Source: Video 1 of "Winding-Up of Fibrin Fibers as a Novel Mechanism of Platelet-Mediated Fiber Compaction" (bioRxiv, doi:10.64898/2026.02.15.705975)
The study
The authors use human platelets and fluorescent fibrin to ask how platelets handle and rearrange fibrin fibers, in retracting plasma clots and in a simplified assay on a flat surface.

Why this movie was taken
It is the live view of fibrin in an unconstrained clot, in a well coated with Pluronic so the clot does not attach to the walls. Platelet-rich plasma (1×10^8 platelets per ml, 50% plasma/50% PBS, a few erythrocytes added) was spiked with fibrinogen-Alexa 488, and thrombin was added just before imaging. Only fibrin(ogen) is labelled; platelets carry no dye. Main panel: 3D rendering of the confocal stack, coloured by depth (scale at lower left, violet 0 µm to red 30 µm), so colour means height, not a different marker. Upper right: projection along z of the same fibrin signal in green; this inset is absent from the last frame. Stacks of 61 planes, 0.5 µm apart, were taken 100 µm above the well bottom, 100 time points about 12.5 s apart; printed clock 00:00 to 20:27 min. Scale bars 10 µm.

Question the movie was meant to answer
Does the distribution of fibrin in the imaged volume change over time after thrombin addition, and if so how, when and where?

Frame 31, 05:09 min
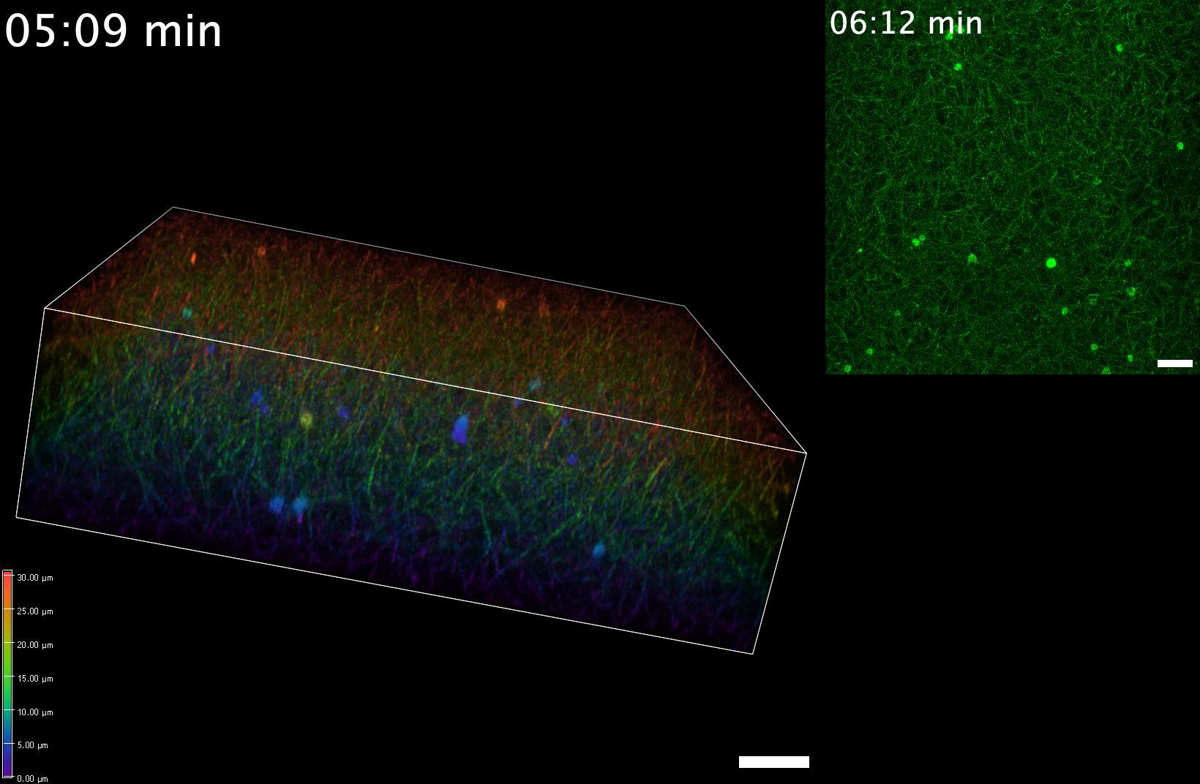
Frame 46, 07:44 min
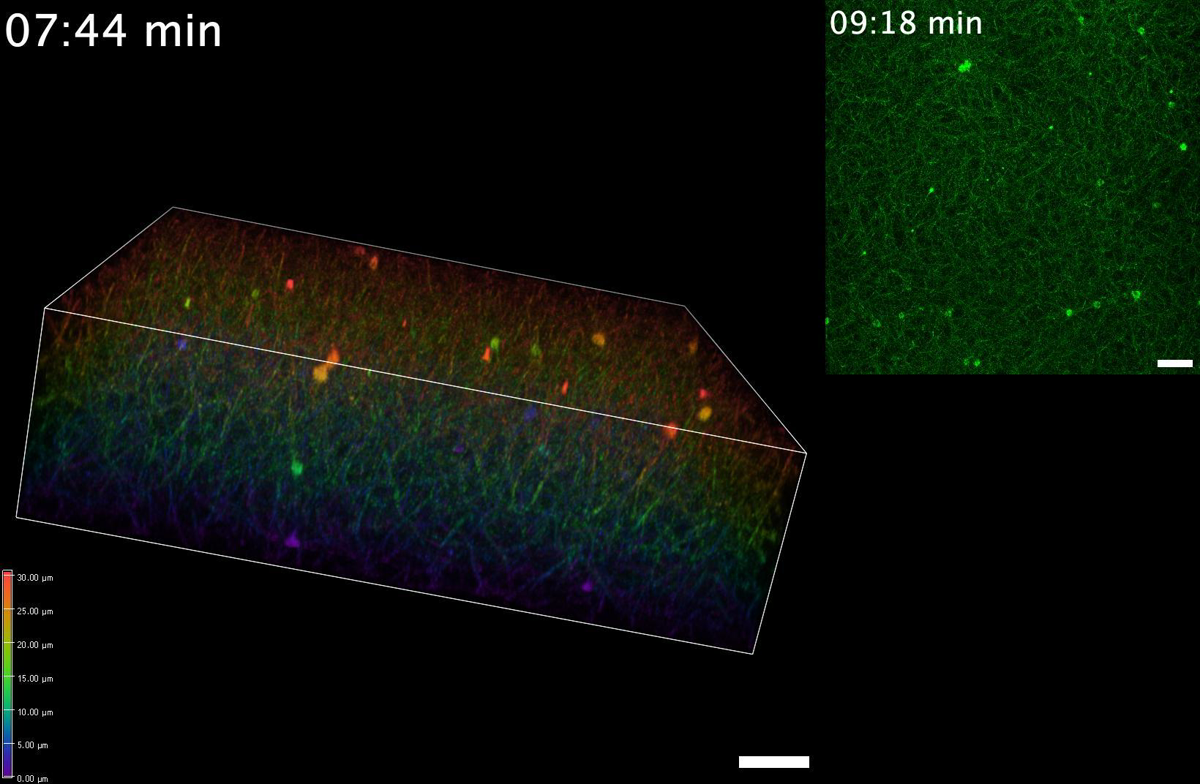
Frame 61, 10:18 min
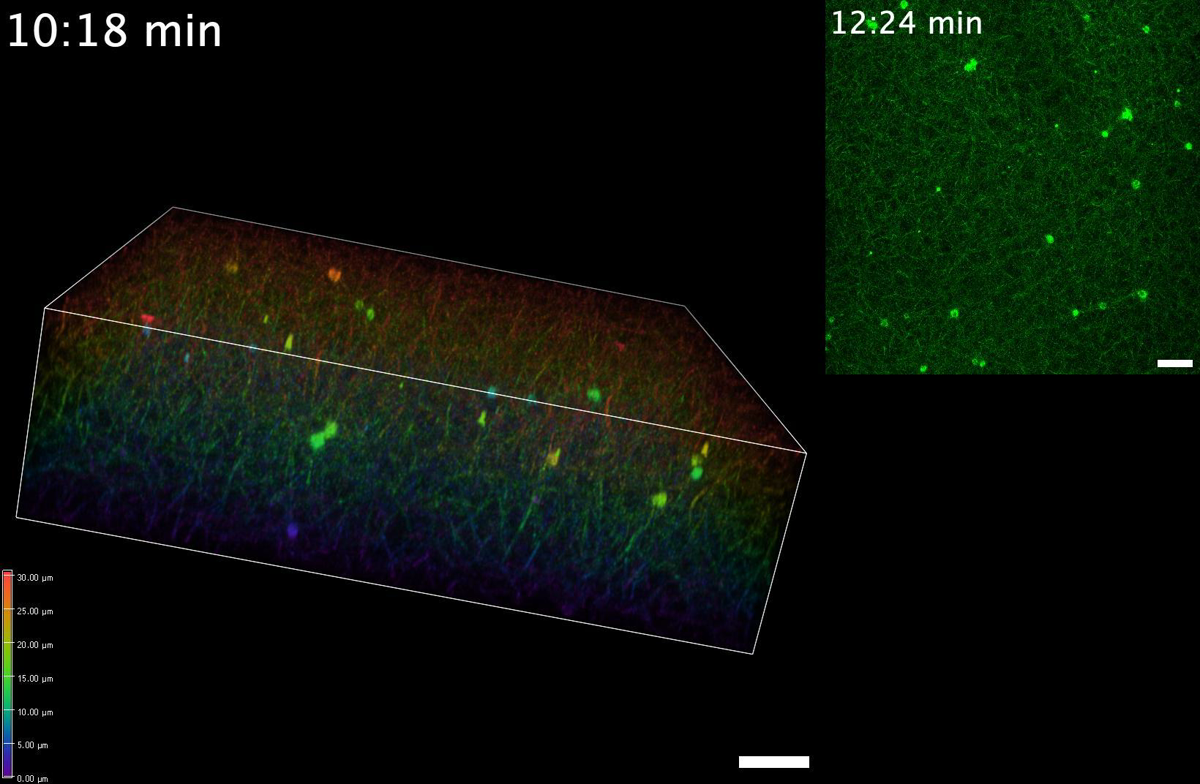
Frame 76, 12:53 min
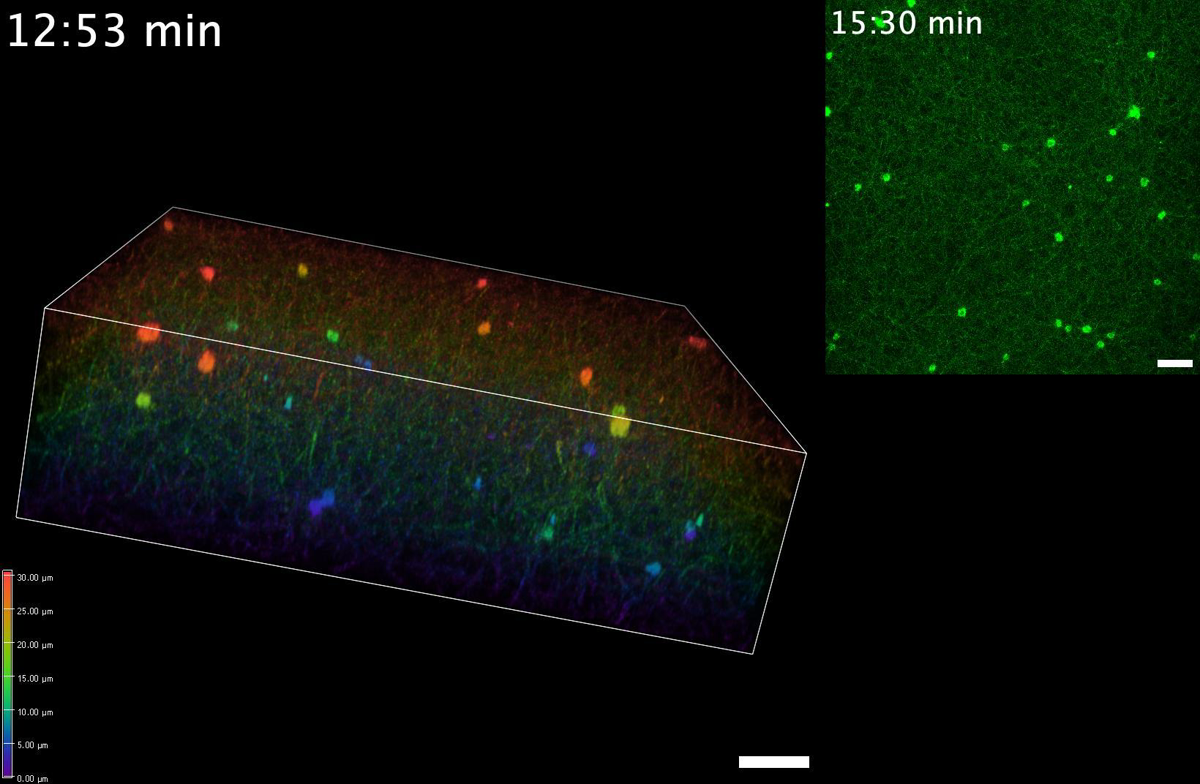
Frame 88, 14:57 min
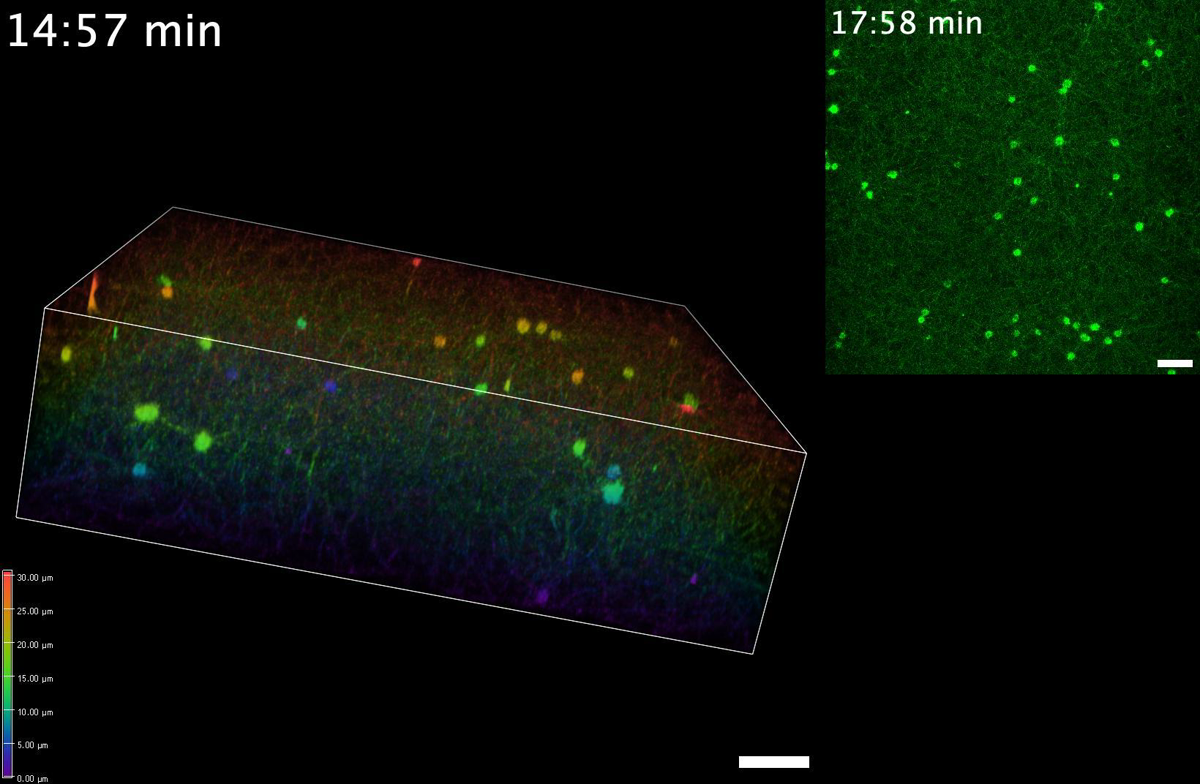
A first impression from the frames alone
Sinking speed and vertical strain rate fit one clot compacting against a nearly still base near the well floor. The notes treat descent and vertical compaction as two facts; together they are close to self-consistent. Late sites sink at about 6 µm/min while gaps between heights close by about 7% per minute. Dividing speed by strain rate puts the plane of zero motion about 85 µm below the volume, and imaging is about 100 µm above the well bottom. The same division gives about 70-85 µm in the middle of the movie. This suggests roughly uniform compaction of the column beneath, so the rising sinking speed would report how fast the whole lower clot shortens. Focus drift gives no gradient, and free settling of an intact clot gives none either. Poroelastic collapse under weight remains possible, as does contraction. Early speeds near 2 µm/min would imply under 2% per minute, which could explain why compaction was not detected then.

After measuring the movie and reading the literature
Shrinking clot compacts downward above a nearly still level
In one filmed blood clot meant to shrink freely, points near the bottom sink faster the higher they lie, as if the clot were shortening above a still level about 75 micrometres below the imaged slab, near the floor of the well, while it hardly narrows sideways there.

Two limits come first. No floor beads, second stack height, platelet-free clot or myosin-inhibited clot exist for this movie, so neither the identity of the still level nor the driver can be tested. And one sign of a held base failed: fibrin sites drift sideways faster with height late on, in 4 of 7 time windows, but the fibres between them do not, although the same fibre method recovers an imposed shear.

When platelets pull on fibrin, a clot loses volume. The movie follows a 30 µm slab about 100 µm above a Pluronic-coated floor. The first reader proposed that sinking and vertical compaction are one motion: a column shortening above a still base. I rebuilt site positions in three dimensions; heights from colour and from camera geometry agree with an SD of 0.37 µm.

The observation holds in this clot. Of 487 site pairs separated in height, 477 close, including all 340 after 16 min, at a median 6.2% per min; sideways pairs change by 0.14% per min. From 10 min on, speed rises from 4 to 6 µm/min and the extrapolated still level stays 61-84 µm below the slab in five bins. A stricter comparison within frames gives 73 µm (66-82) for 12-20.5 min. Before 10 min the sites do not fix the level. The fibres show the gradient from 3.7 min, not earlier, and their level lies deeper at 5-11 min (corrected with), so a constant level is shown for the later half only.

The simplest reading is vertical compaction above a nearly still base, with little sideways narrowing. A clot contracting freely about its own centre should narrow too. What is not seen is the base itself. The paper does not say which plane stood at 100 µm, so the floor may lie 70-100 µm below the slab, and the level could be a quiet layer above it. Contraction is favoured over weight by the lag, the rising then levelling rate and a permeability estimate (assumed density), but this is inference. A roughly twofold densification implied by the strain was not visible in background brightness. A distorted height scale is unlikely but not fully excluded.

The paper reports node formation only; its Fig. 1A shows some clots standing on broad bases and others hanging. Kim et al. tracked velocity gradients in contracting clots, still at the centre, and anchored collagen gels lose height. What is left is modest: a height profile in one nominally unconstrained clot that looks held from below where it was filmed.

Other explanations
1. Focus or stage drift alone: gives no height gradient (synthetic rigid control); <3%. Drift added to real compaction would shift the plane and cannot be excluded without floor beads.
2. Distorted height scale: a fixed distortion by itself mimics a constant plane. It needs a 35-40% scale change over 30 µm; the two height measures agree within 0.8 µm but share the same stack, so this is not a fully independent check. The changing fibre ratio speaks against a fixed distortion. With the shear no longer counted as support, ~7%.
3. Passive collapse under weight: same kinematics possible; lag, rising rate and permeability estimate against; no control movie. ~15%.
4. Contraction towards the clot's own centre plus sinking: predicts sideways strain like the vertical; seen 0.14% vs 6.2% per min. ~10%. The deeper fibre plane at 5-11 min leaves room for some base motion.
5. Reversed z direction (clot rising): several clots in Fig. 1A hang from the meniscus; the match to the stated 100 µm favours 0 µm being lowest. ~7%.
Also against or unresolved: summed strain implies about 2.2-fold densification (my sum of a check rates), yet inset background stays at 43-45 grey levels while sites in view rise to 52; projection, bleaching and uptake into nodes make this weak.

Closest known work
Nearest: PMC5668372 (Kim 2017, opened): 3D platelet tracking in contracting plasma clots, volumetric strain, inhibitors, detergent-coated glass; their model keeps platelets still at the clot centre with speed rising to the edge. Same: velocity gradient and local strain. Left as new: speed against height, with the still level near the floor and little sideways strain, in one clot. Their mean speeds are 0.4-1.2 µm/min, though single edge speeds go much higher.
PMC10449797 (opened by keyword) and PMC7998474 (opened by keyword): edge platelets faster than central ones; no vertical profile seen.
PMC6650198 (opened by keyword): anchored fibroblast collagen gels lose height, over days, with deliberate anchorage.
PMC6018151 (opened by keyword): contracting free poroelastic actomyosin gel.
PMC4409067 (opened by keyword): permeability value only.

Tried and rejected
Sideways shear as proof of a held base: site shear is above zero in 4 of 7 windows, zero plane bounded in 4 of 7 (-58, -91, -45, -66 µm; pooled -66, -84 to -52), but fibres contradict it in a test shown able to see it; withdrawn as support.
Front-face strip correlation gave almost no gradient; perspective and depth mixing make it insensitive, so it was replaced by colour-resolved matching checked on synthetic renderings.
First early fibre fits had the wrong sign; masking the static wireframe removed this from 3.7 min on, not before.
Colour-only heights gave similar planes with wider intervals, unbounded before 11 min.
Background brightness and site count gave no decisive density test.

